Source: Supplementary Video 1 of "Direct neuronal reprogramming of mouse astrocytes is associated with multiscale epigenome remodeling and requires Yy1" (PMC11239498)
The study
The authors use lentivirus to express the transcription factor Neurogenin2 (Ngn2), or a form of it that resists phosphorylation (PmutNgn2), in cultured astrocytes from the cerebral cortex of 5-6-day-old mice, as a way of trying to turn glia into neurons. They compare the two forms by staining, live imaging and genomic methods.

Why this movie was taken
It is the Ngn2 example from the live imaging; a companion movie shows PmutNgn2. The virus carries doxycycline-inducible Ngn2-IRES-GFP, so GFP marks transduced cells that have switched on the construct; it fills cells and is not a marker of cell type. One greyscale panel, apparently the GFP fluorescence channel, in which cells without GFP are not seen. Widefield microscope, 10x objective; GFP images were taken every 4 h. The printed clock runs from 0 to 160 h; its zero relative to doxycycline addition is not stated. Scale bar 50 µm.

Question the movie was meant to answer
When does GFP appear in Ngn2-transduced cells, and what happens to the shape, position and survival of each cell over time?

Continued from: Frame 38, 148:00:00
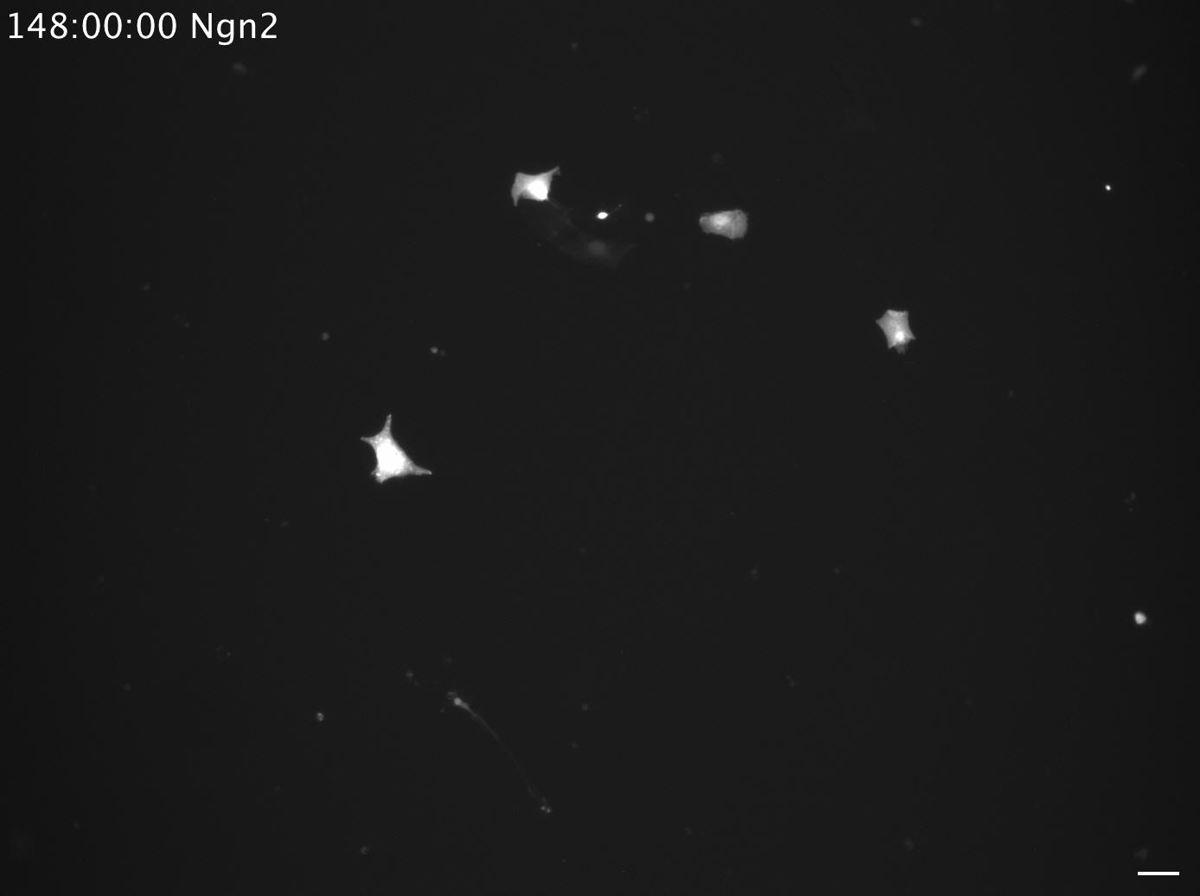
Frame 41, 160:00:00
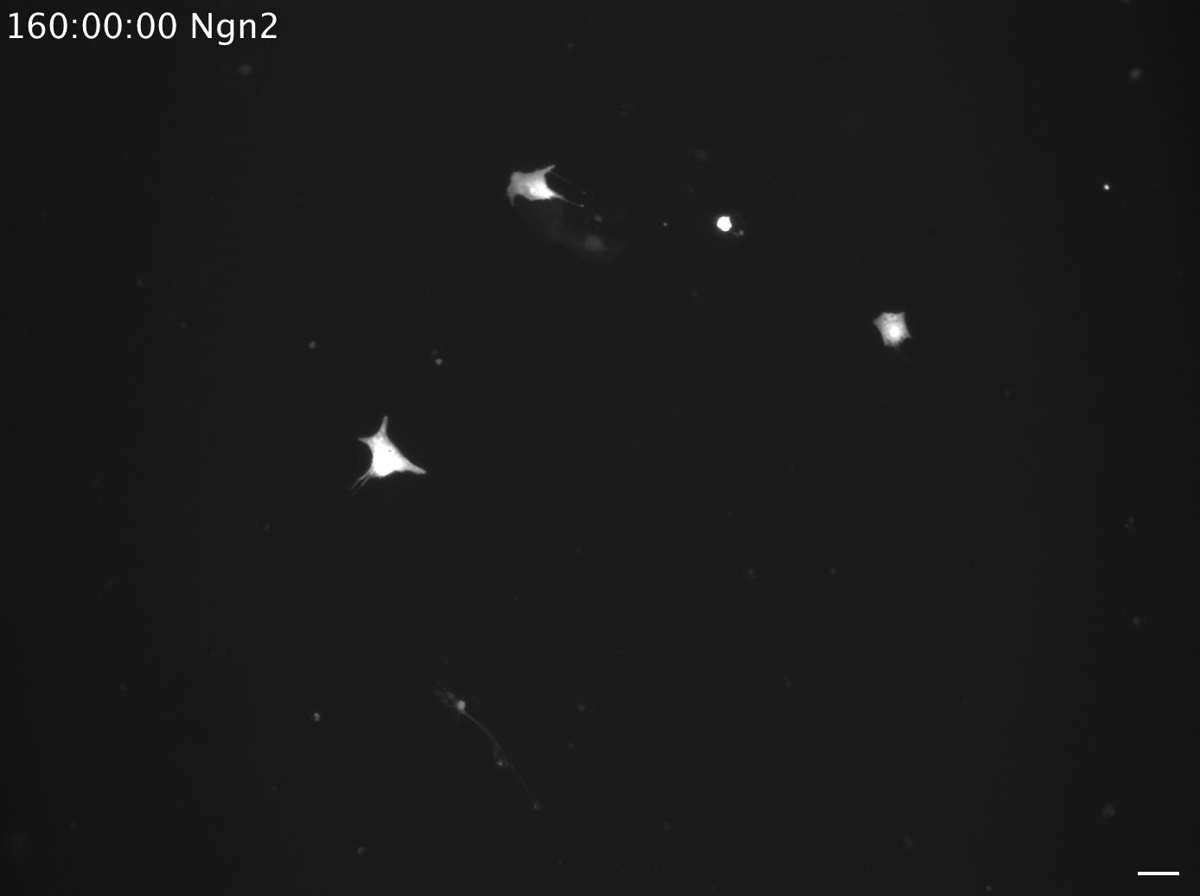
By the end, death has removed most of the GFP cells, and a glia-like shape no longer looks protective, contrary to what my last note suggested. The last bright remnant of the upper pair breaks into specks by 152 h, confirming its death, while the faint spread cell below it survives. The broad cell to its right stays spread until 156 h, then becomes an intense ball with a small body beside it by 160 h, probably dying, though mitosis cannot be excluded. The ball at the right edge is gone by 160 h.

The neuron-like cell survives with a nearly fixed soma, but a swelling shifts about 70 µm toward it from near the far tip by 156 h. The process between soma and swelling brightens while the distal strand stays thin. This could be retrograde transport or retraction of cytoplasm toward the soma, so its neurite is not clearly stable.

The star and the upper-left cell extend fine processes of roughly 25 and 40 µm, which could be late outgrowth or retraction fibres. Both remain broad, so this movie ends with one plausible, marker-unproven conversion.

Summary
Postnatal cortical astrocytes carry a doxycycline-inducible cassette that makes Ngn2 and GFP from one transcript. Ngn2, a proneural factor, can activate neuronal genes, but the cell must also dismantle its glial programme and rebuild its cytoskeleton, and here few cells seem to manage this. GFP is almost absent at 0 h and appears asynchronously from about 4 h, marking dozens of mostly broad, star-shaped or spindle-shaped cells by 12-16 h. From 20-28 h, cells contract, bleb or migrate. From about 36 h, many become bright balls that disappear or fragment, usually within 4-12 h, most probably through death and detachment. One bright cell has a small soma and thin processes at 24 h, contracts at 28 h, recovers by 32 h, and is bipolar with long processes by 56-68 h. The upper pair looks neuron-like from about 92 h but dies by 144-152 h. At 160 h, the neuron-like cell, three broad or polygonal cells, one faint spread cell and one probably dying ball are the main GFP cells left, if the vanished neighbours are discounted.

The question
The movie answers this partly. GFP onset is clear to within 4 h of clock time (0-16 h), but not relative to doxycycline. Shape and position can be followed in many cells: most stay glia-like or round up, while one keeps a neuron-like shape (32, 56, 100 and 160 h) and its soma shuttles along long processes. Its starting shape is uncertain: a slender bipolar cell about 160 µm long occupied the same place at 8 h, so thin arms alone do not prove conversion. Survival is poor, with dozens of GFP cells at 32 h and only about five conspicuous ones at 160 h. Ball formation followed by disappearance supports death, but faint cells that fade could have silenced the cassette or left the field. Some identities are uncertain at 4 h sampling. With a retroviral vector, similar astrocytes took about 4 days to begin conversion and about 70% became βIII-tubulin-positive by about 10 days (PMC2872647), so shape over 160 h may undercount conversion. The companion PmutNgn2 movie also loses many GFP cells, and neither is a GFP-only control, so neuronal identity and any harm specific to Ngn2 remain open.

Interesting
1. The neuron-like cell's soma slides back and forth while its distal tip moves little, apart from about 30 µm of growth near 100 h (68-128 h). Motors may move the nucleus along anchored neurites; opposing kinesin and dynein do so in migrating granule neurons (PMC11310688). I am confident of the movement, not the mechanism. Imaging every few minutes with nuclear and microtubule labels, plus dynein or myosin II inhibition, would test it.

2. Contraction can be reversible: the future neuron-like cell has thin processes at 24 h, is probably the compact body at 28 h, and regrows processes by 32 h, while its dimmer neighbour is lost. This looks more like a survived stress response than the start of conversion. Its early slender shape also allows an oligodendrocyte precursor, about 1% of cells at plating in a similar culture (PMC2872647). It is one cell, so this is a guess. Astrocyte fate-mapping, caspase reporters and later neuronal staining would help.

3. The star stays glia-like despite strong GFP through 160 h, with GFP-excluding holes clear from 48 h. Its late brightening goes with contraction, not clearly with more reporter. Ngn2 may be degraded or blocked at chromatin, and the holes may be stress vacuoles, though some over the bright centre could be nucleoli. Persistence is clear; the explanations are guesses. Ngn2 and target-gene staining, lysosomal and nuclear dyes and a GFP-only control would test them.

